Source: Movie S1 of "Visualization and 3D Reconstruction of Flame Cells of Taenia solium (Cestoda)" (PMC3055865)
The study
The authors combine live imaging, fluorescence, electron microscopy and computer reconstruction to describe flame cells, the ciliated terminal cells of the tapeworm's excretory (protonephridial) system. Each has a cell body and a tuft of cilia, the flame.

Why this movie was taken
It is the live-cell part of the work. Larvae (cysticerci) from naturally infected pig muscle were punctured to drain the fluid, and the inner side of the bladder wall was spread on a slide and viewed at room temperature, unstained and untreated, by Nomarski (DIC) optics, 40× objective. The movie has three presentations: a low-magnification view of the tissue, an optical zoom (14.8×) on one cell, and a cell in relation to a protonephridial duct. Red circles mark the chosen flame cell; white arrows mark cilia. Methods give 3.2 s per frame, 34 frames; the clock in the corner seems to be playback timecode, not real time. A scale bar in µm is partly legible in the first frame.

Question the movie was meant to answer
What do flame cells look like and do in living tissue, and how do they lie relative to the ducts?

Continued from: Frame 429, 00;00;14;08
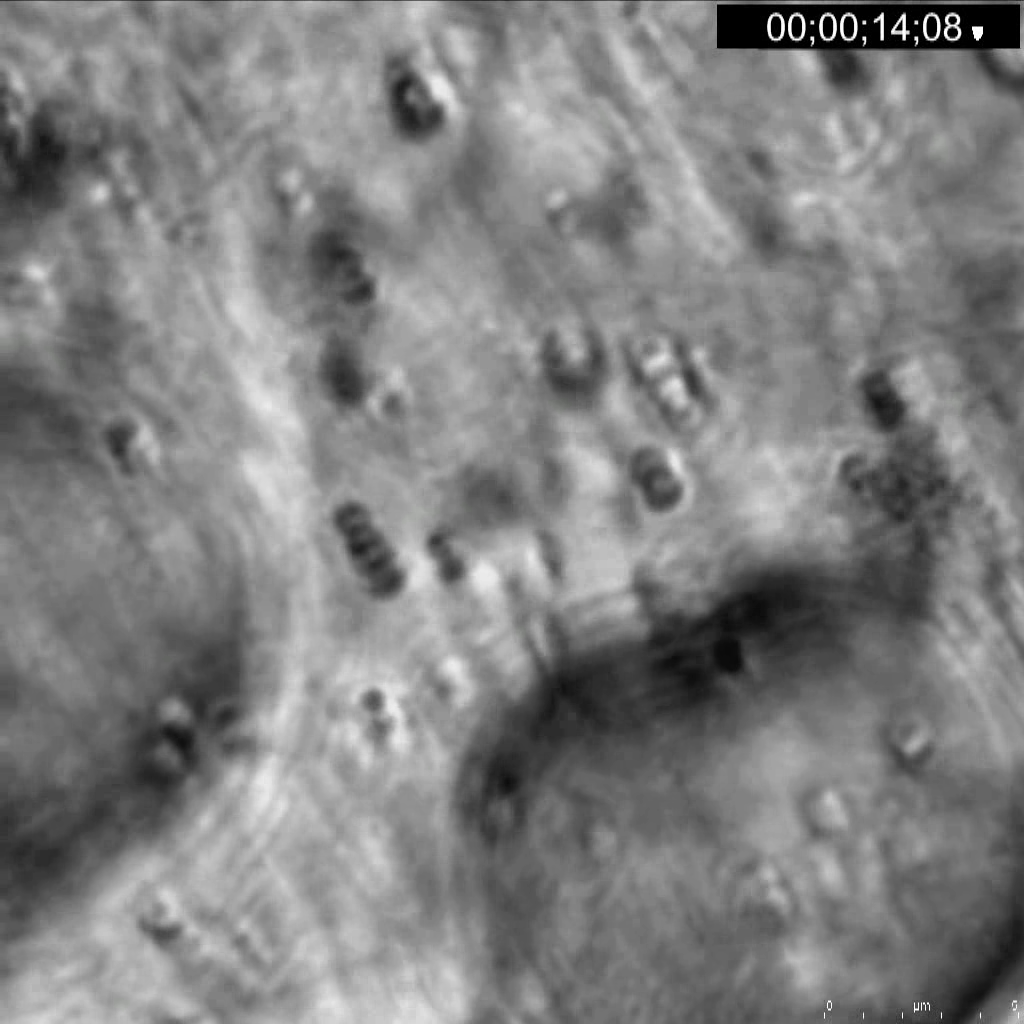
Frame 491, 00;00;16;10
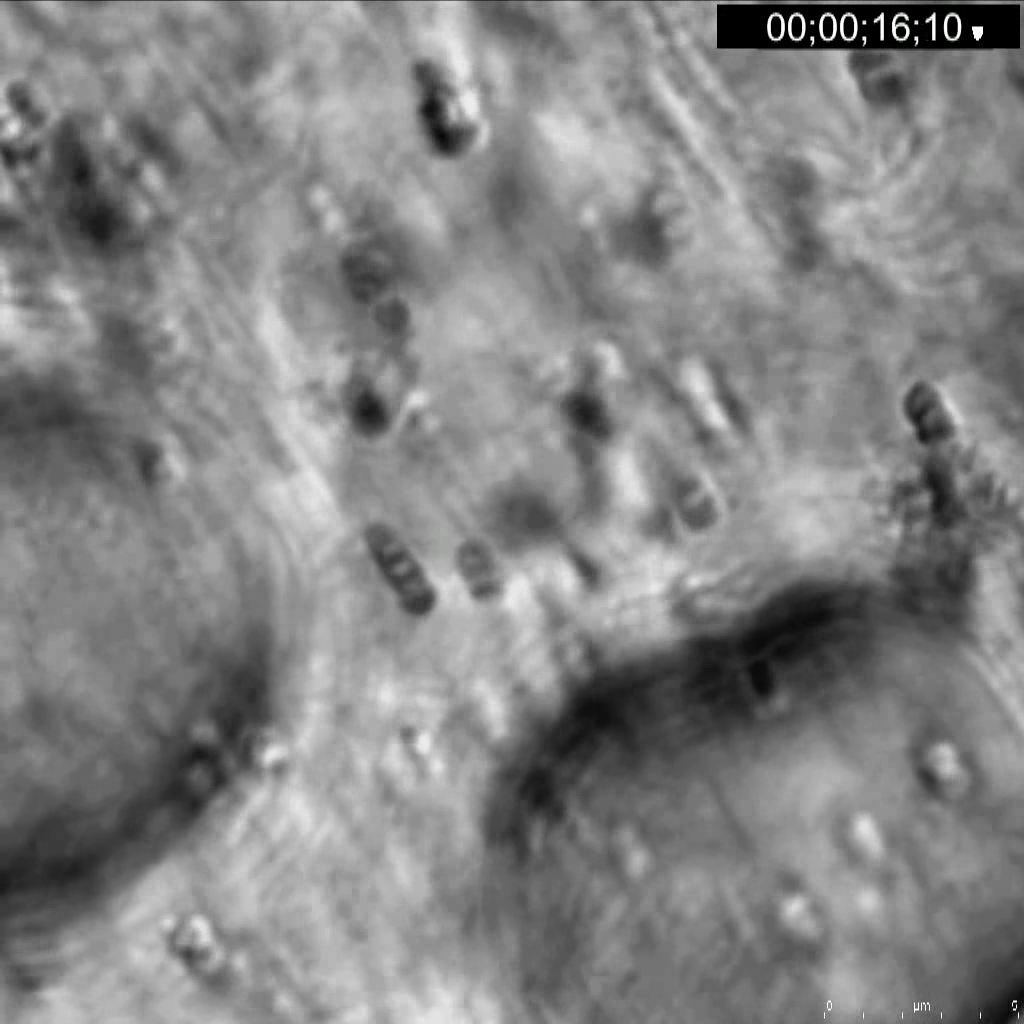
The flame keeps beating. The tuft above the corpuscle changes shape back and forth rather than in one direction: its sides look kinked and broken, straighten briefly into a long, pointed column, then break into short segments again. The kinks along its flanks recur about every 2.5 µm, so a tuft 5–6 µm long holds roughly two bends at once, as if waves pass along it. Over the same interval the neighbouring granular rod passes gradually from stacked beads to a pale-centred outline, as expected from a slow focal shift, and the wall drifts about 1 µm as one sheet. Smooth focus change or drift would not give the tuft's reversals.

Bending waves along a packed bundle would push fluid toward the tubule. Sampling every few seconds catches scattered beat phases, so no frequency or wave direction can be read, and if each image was built up line by line, some kinks could be successive strokes rather than simultaneous bends. The basal bands fade with the refocusing, which favours optical fringes over ciliary roots. The cell body, tubule and fluid flow remain unresolved.

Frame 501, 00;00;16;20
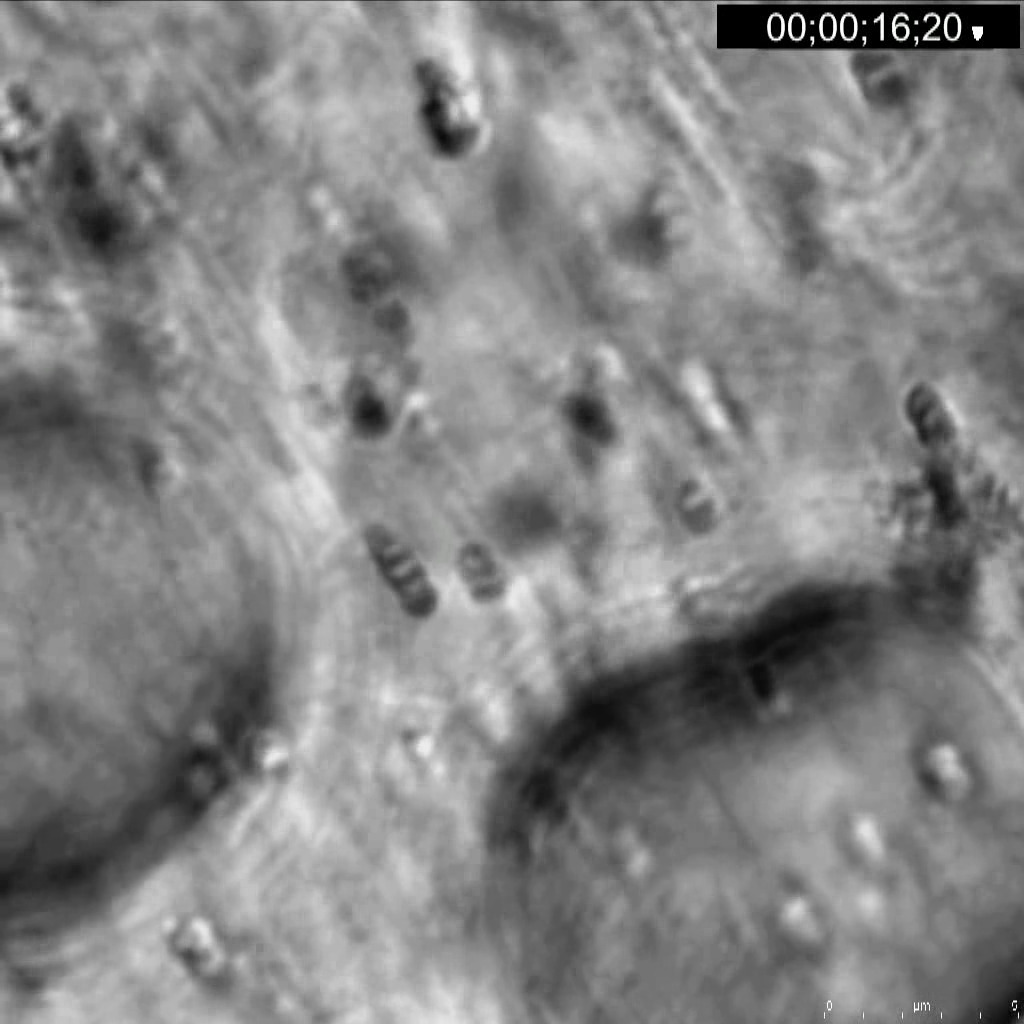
The cilia of the chosen cell are still changing shape, and here the change is clearly their own. The tuft's dark flanks, including the short slanted segment near the corpuscle, soften and then fade away, and its pale core dissolves into a diffuse patch with no pointed outline. The banded rods a few micrometres away keep their form, the corpuscle's edge stays equally dark, and the wall hardly moves at all, by only a few hundredths of a micrometre. A focal shift large enough to erase the tuft should have altered these neighbours too, so focus and drift are close to ruled out as the cause.

Probably the cilia have bent or rotated partly out of the thin DIC focal plane, or their packing has changed so that neighbouring axonemes no longer give a sharp common edge. Motion during the exposure could also blur them, and video compression may exaggerate the smoothing. The change comes in two steps, one per 3.2 s sample, during which many strokes could pass unseen. The cell body and tubule remain unresolved, so fluid pumping is inferred from other flame cells.

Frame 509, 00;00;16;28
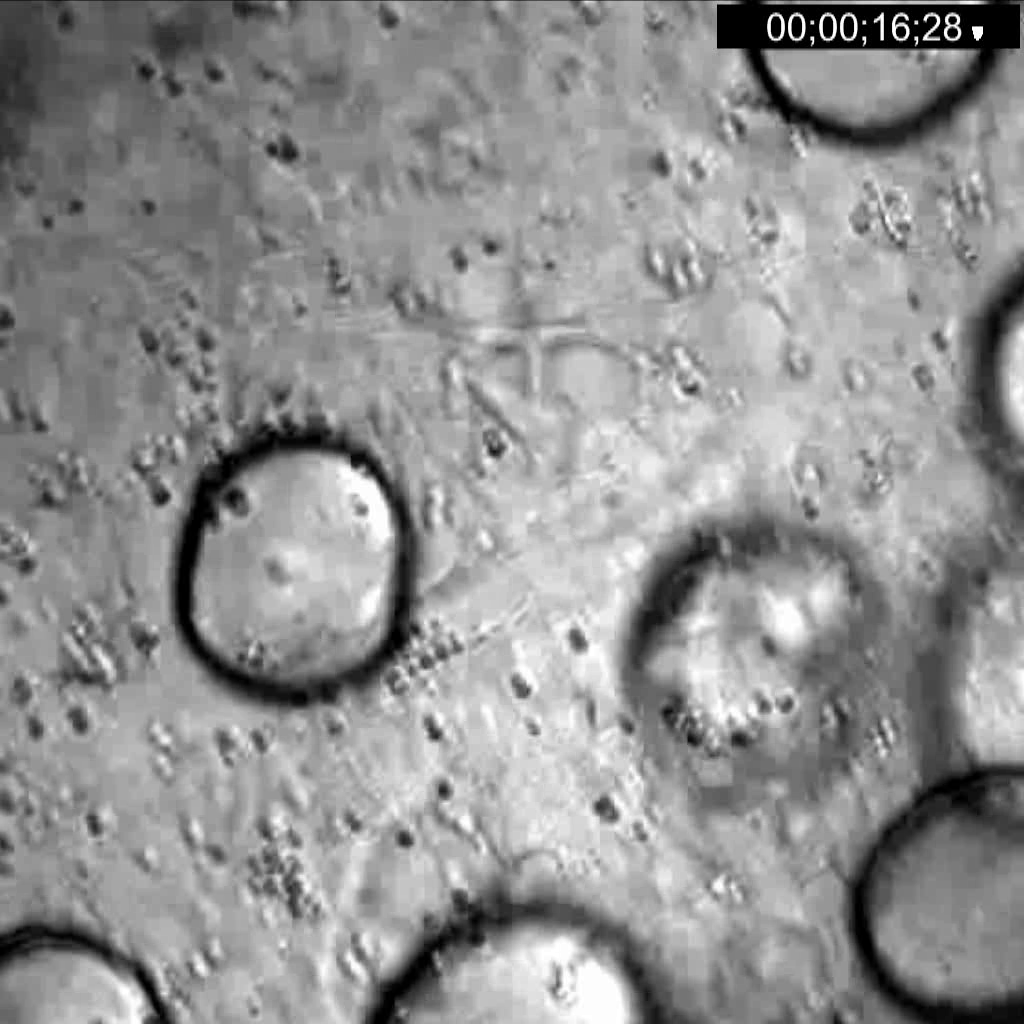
The movie has moved to its third presentation, a wider view meant to relate a flame cell to its duct, so the changed scene is not a response of the bladder wall. Just before the switch, the first flame was still shifting: part of its pale core and one dark flank re-formed faintly in the last sample, while the rods beside it kept their form.

In the new view, probably another region of the wall, fine pale lines meet almost at right angles between the corpuscles, with a curved line arching away beside the junction. They could be a branching protonephridial duct: in flatworms generally, fine tubules from several flame cells join larger ducts, which carry the filtrate onward. Crossing muscle fibres would look similar, and I cannot make out a continuous lumen. A short, slanted, dark-sided streak just below the junction is a possible flame, but nothing is marked and one frame cannot show beating. If these are a flame and duct, the streak should change shape while the pale lines stay steady.

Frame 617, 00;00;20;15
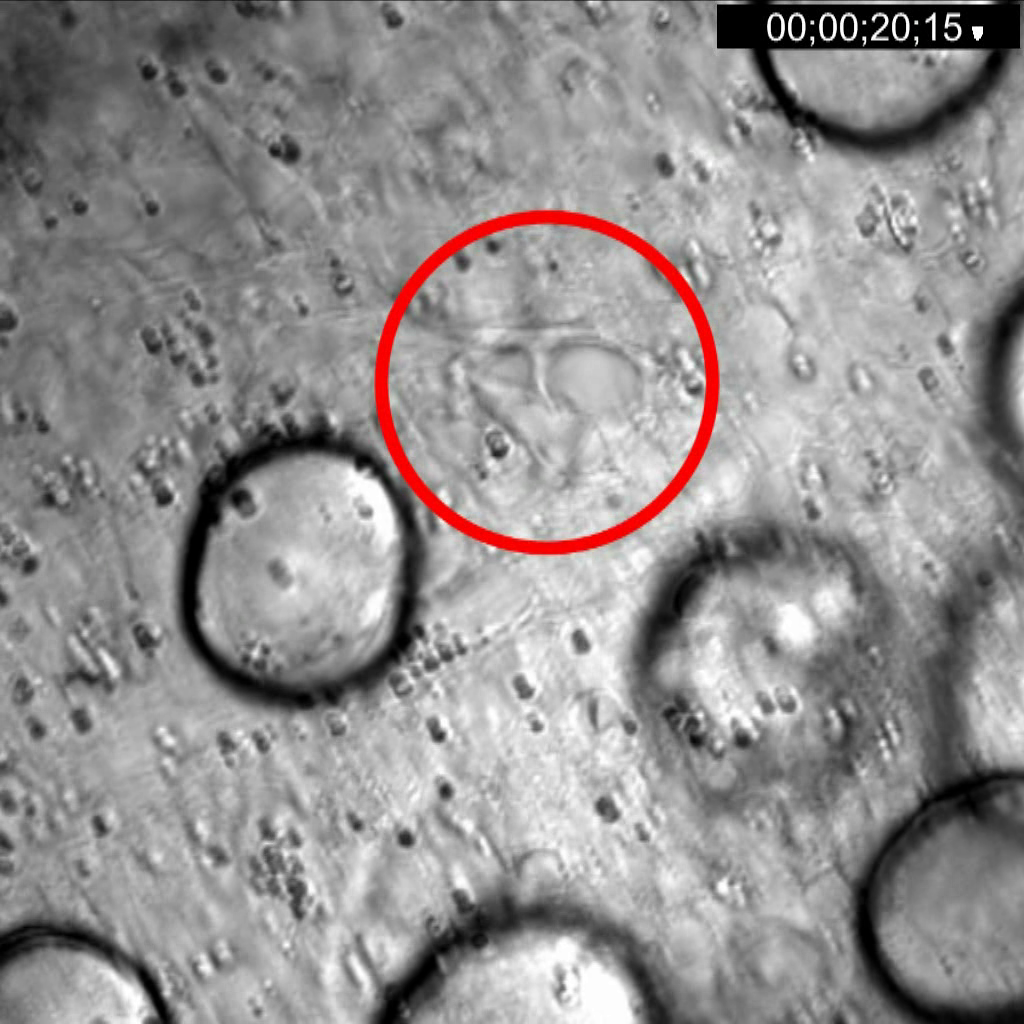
The authors now circle the junction, and the slanted streak inside it is probably the flame, because it is the one structure that keeps changing. It forms the dark outer edge of a wedge whose interior brightens and dims from sample to sample: a pale patch appears at its narrow end, gives way to a thin oblique line, then brightens again. With drift removed, the wedge changes about three to five times more per sample than the surrounding wall, as expected of bending cilia, and the dark edge varies in thickness with it.

The neighbouring structures behave as fixed walls. The curved line I took for part of a branching duct now looks like the upper edge of a smooth, rounded body about half as wide as a neighbouring corpuscle, which keeps its form. It could be a cell body, or a dilated duct lumen whose fluid lacks granules. The pale upright line between it and the wedge changes little beyond the general drift and refocusing, so it may be a shared wall or a fine tubule. The wall and its corpuscles drift only slightly, together. Much of the new detail appears early, as compression clears, so that part is not a response. Flow and a continuous flame-to-duct connection remain unseen.

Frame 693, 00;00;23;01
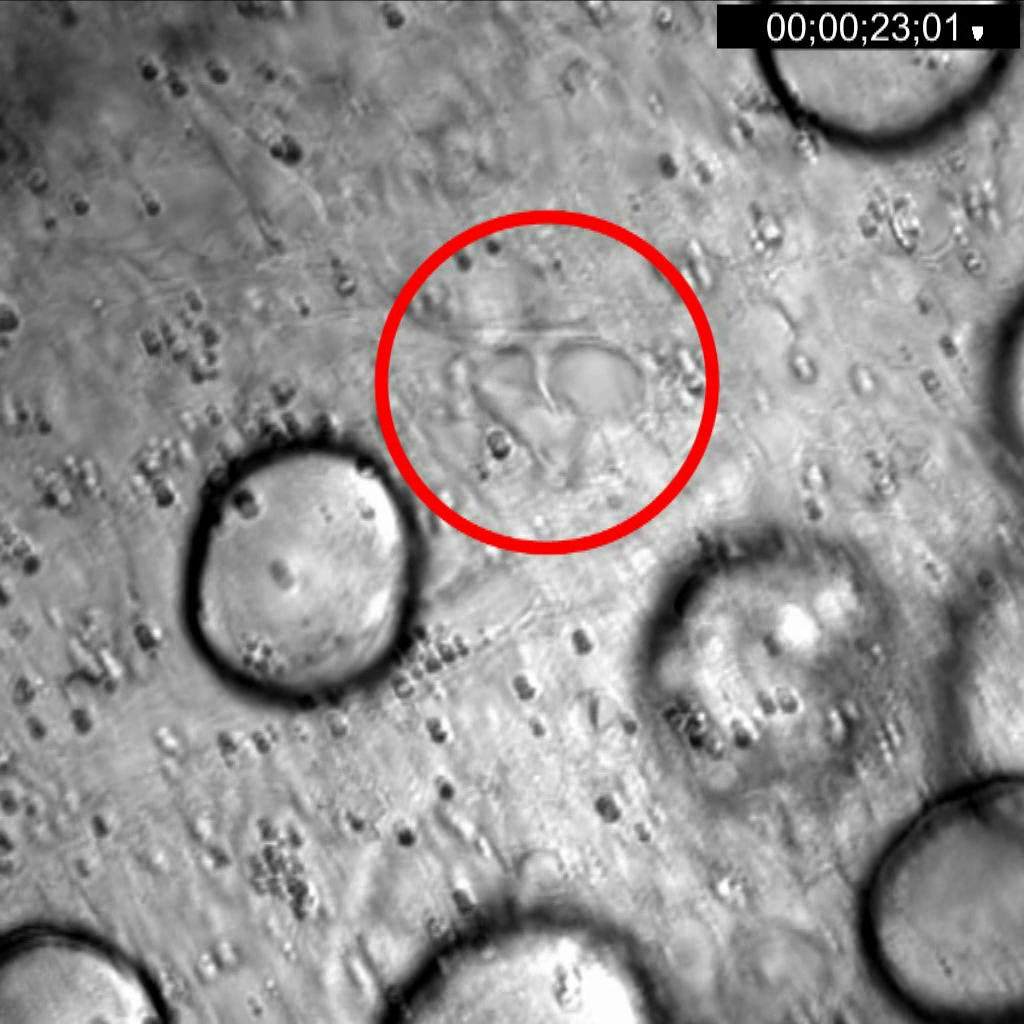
The cilia in the wedge keep moving while the junction around them stays steady. The pale fan inside the wedge narrows, spreads and brightens toward its narrow end from one sample to the next, and its dark outer edge thickens and thins. The change per sample is about three to five times that of the surrounding wall. The oblique pale border just above it shifts with the wedge, giving the compartment beside the rounded body a changing lower edge, so that compartment is probably bounded partly by the moving bundle.

The upright line beside the smooth rounded body looks slightly straighter and more sharply pale-cored at the end than at the start, but it changes little more than the wall does. A shared wall or fine tubule, with slight refocusing, explains it better than a ciliary bundle. The dark granule beside the wedge and the corpuscle rims hardly change, and the tissue barely drifts.

The rounded body neither swells nor empties, which gives no sign of fluid volume change but cannot separate cell body from duct lumen, since steady flow need not alter its size. No particles move through it, and flame-to-duct continuity remains unresolved.

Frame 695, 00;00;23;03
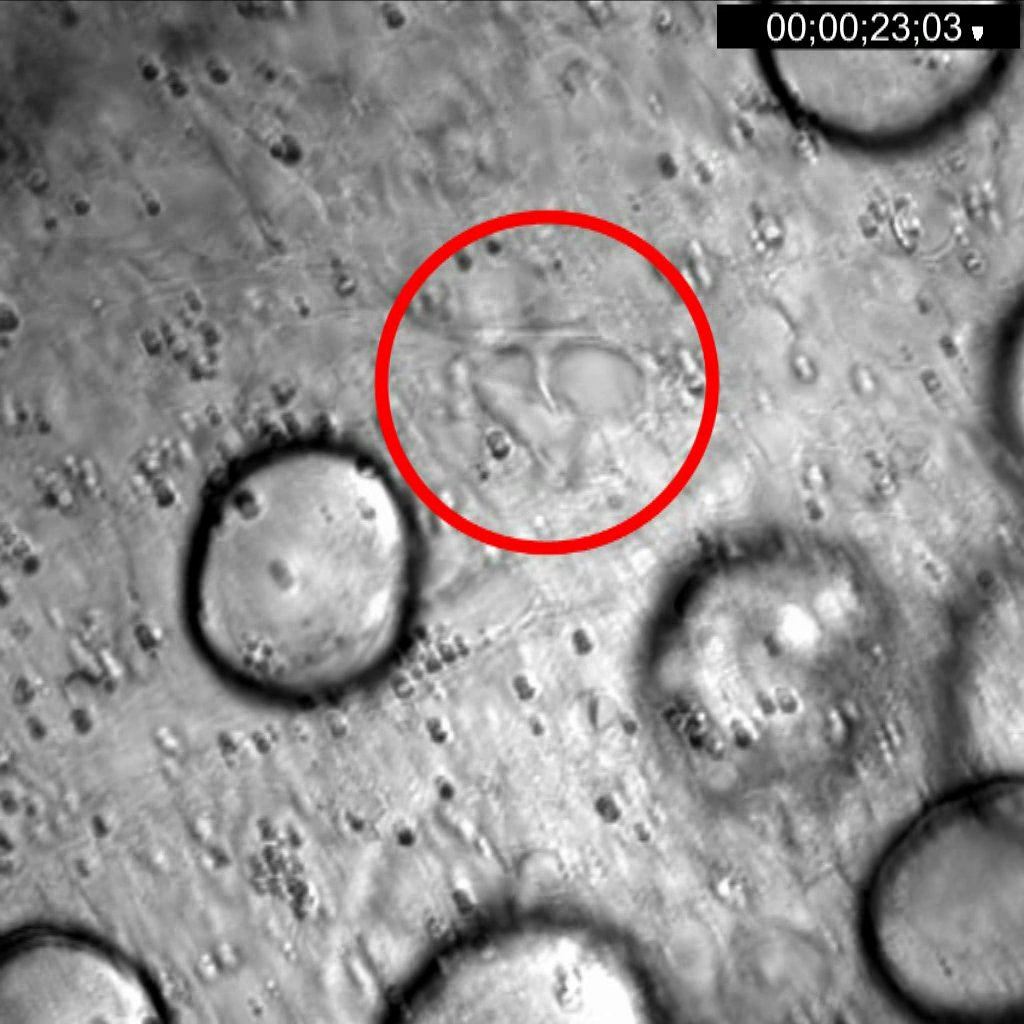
The wedge takes a slightly different form over this very short playback interval, so its cilia have probably moved again. The pale streak inside it sharpens along the oblique border and its dark outer edge becomes straighter, while the smooth rounded body, the neighbouring granules and the corpuscle rims keep their form and the wall does not measurably drift. The wedge changes about three times as much as the surrounding tissue; the upright line varies much less.

The two frames are only two playback counts apart but fall on either side of a new 3.2 s sample, so this is one real step and not a held image. It is small, as would happen if the beat was caught at two similar phases, and it says nothing about speed. With no drift at all, sliding of the sheet cannot explain it, and a focal shift should have touched the granule beside the wedge.

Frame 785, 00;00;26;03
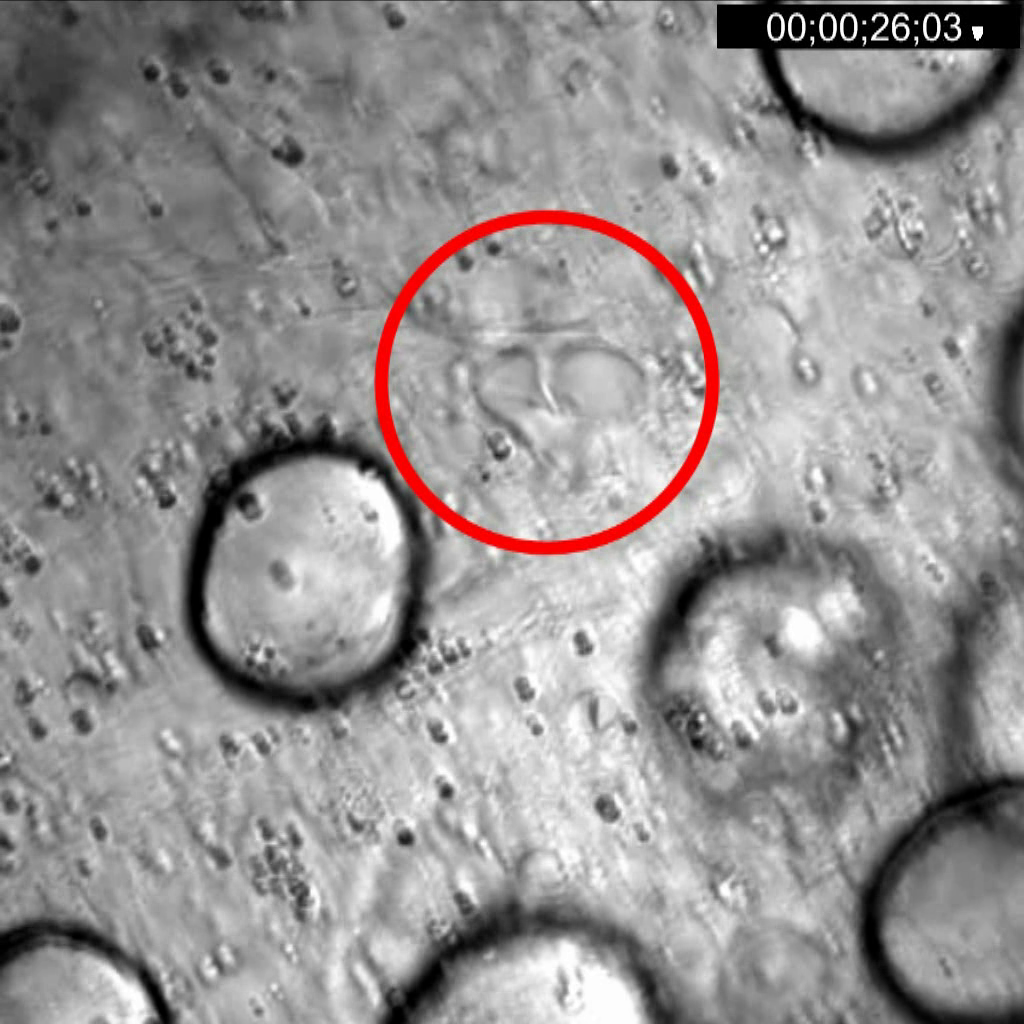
The flame beside the suspected duct is active, and its movement is larger than before. Over about 30 s the wedge's dark outer edge is at times straight, at times S-shaped and at times bowed outward, while its pale interior swells into a patch near the narrow end, collapses to a thin line and re-forms. Such reversals, in a few samples about seven times greater than any change in the surrounding wall, fit a bundle of cilia bending from side to side.

The upright line stays nearly straight and pale-cored between the two rounded compartments, so it is more likely a shared wall or tubule than a flame. The oblique lower border of the compartment beside it moves with the wedge, as would happen if the bundle's near side forms that border.

Some granule clusters well outside the circle also change slowly from sample to sample, through a small focal shift or loose granules shifting, but their change does not follow the wedge's. The wall creeps slightly, without puckering. Neither smooth compartment clearly fills or empties, and flow and flame-to-duct continuity remain unseen.

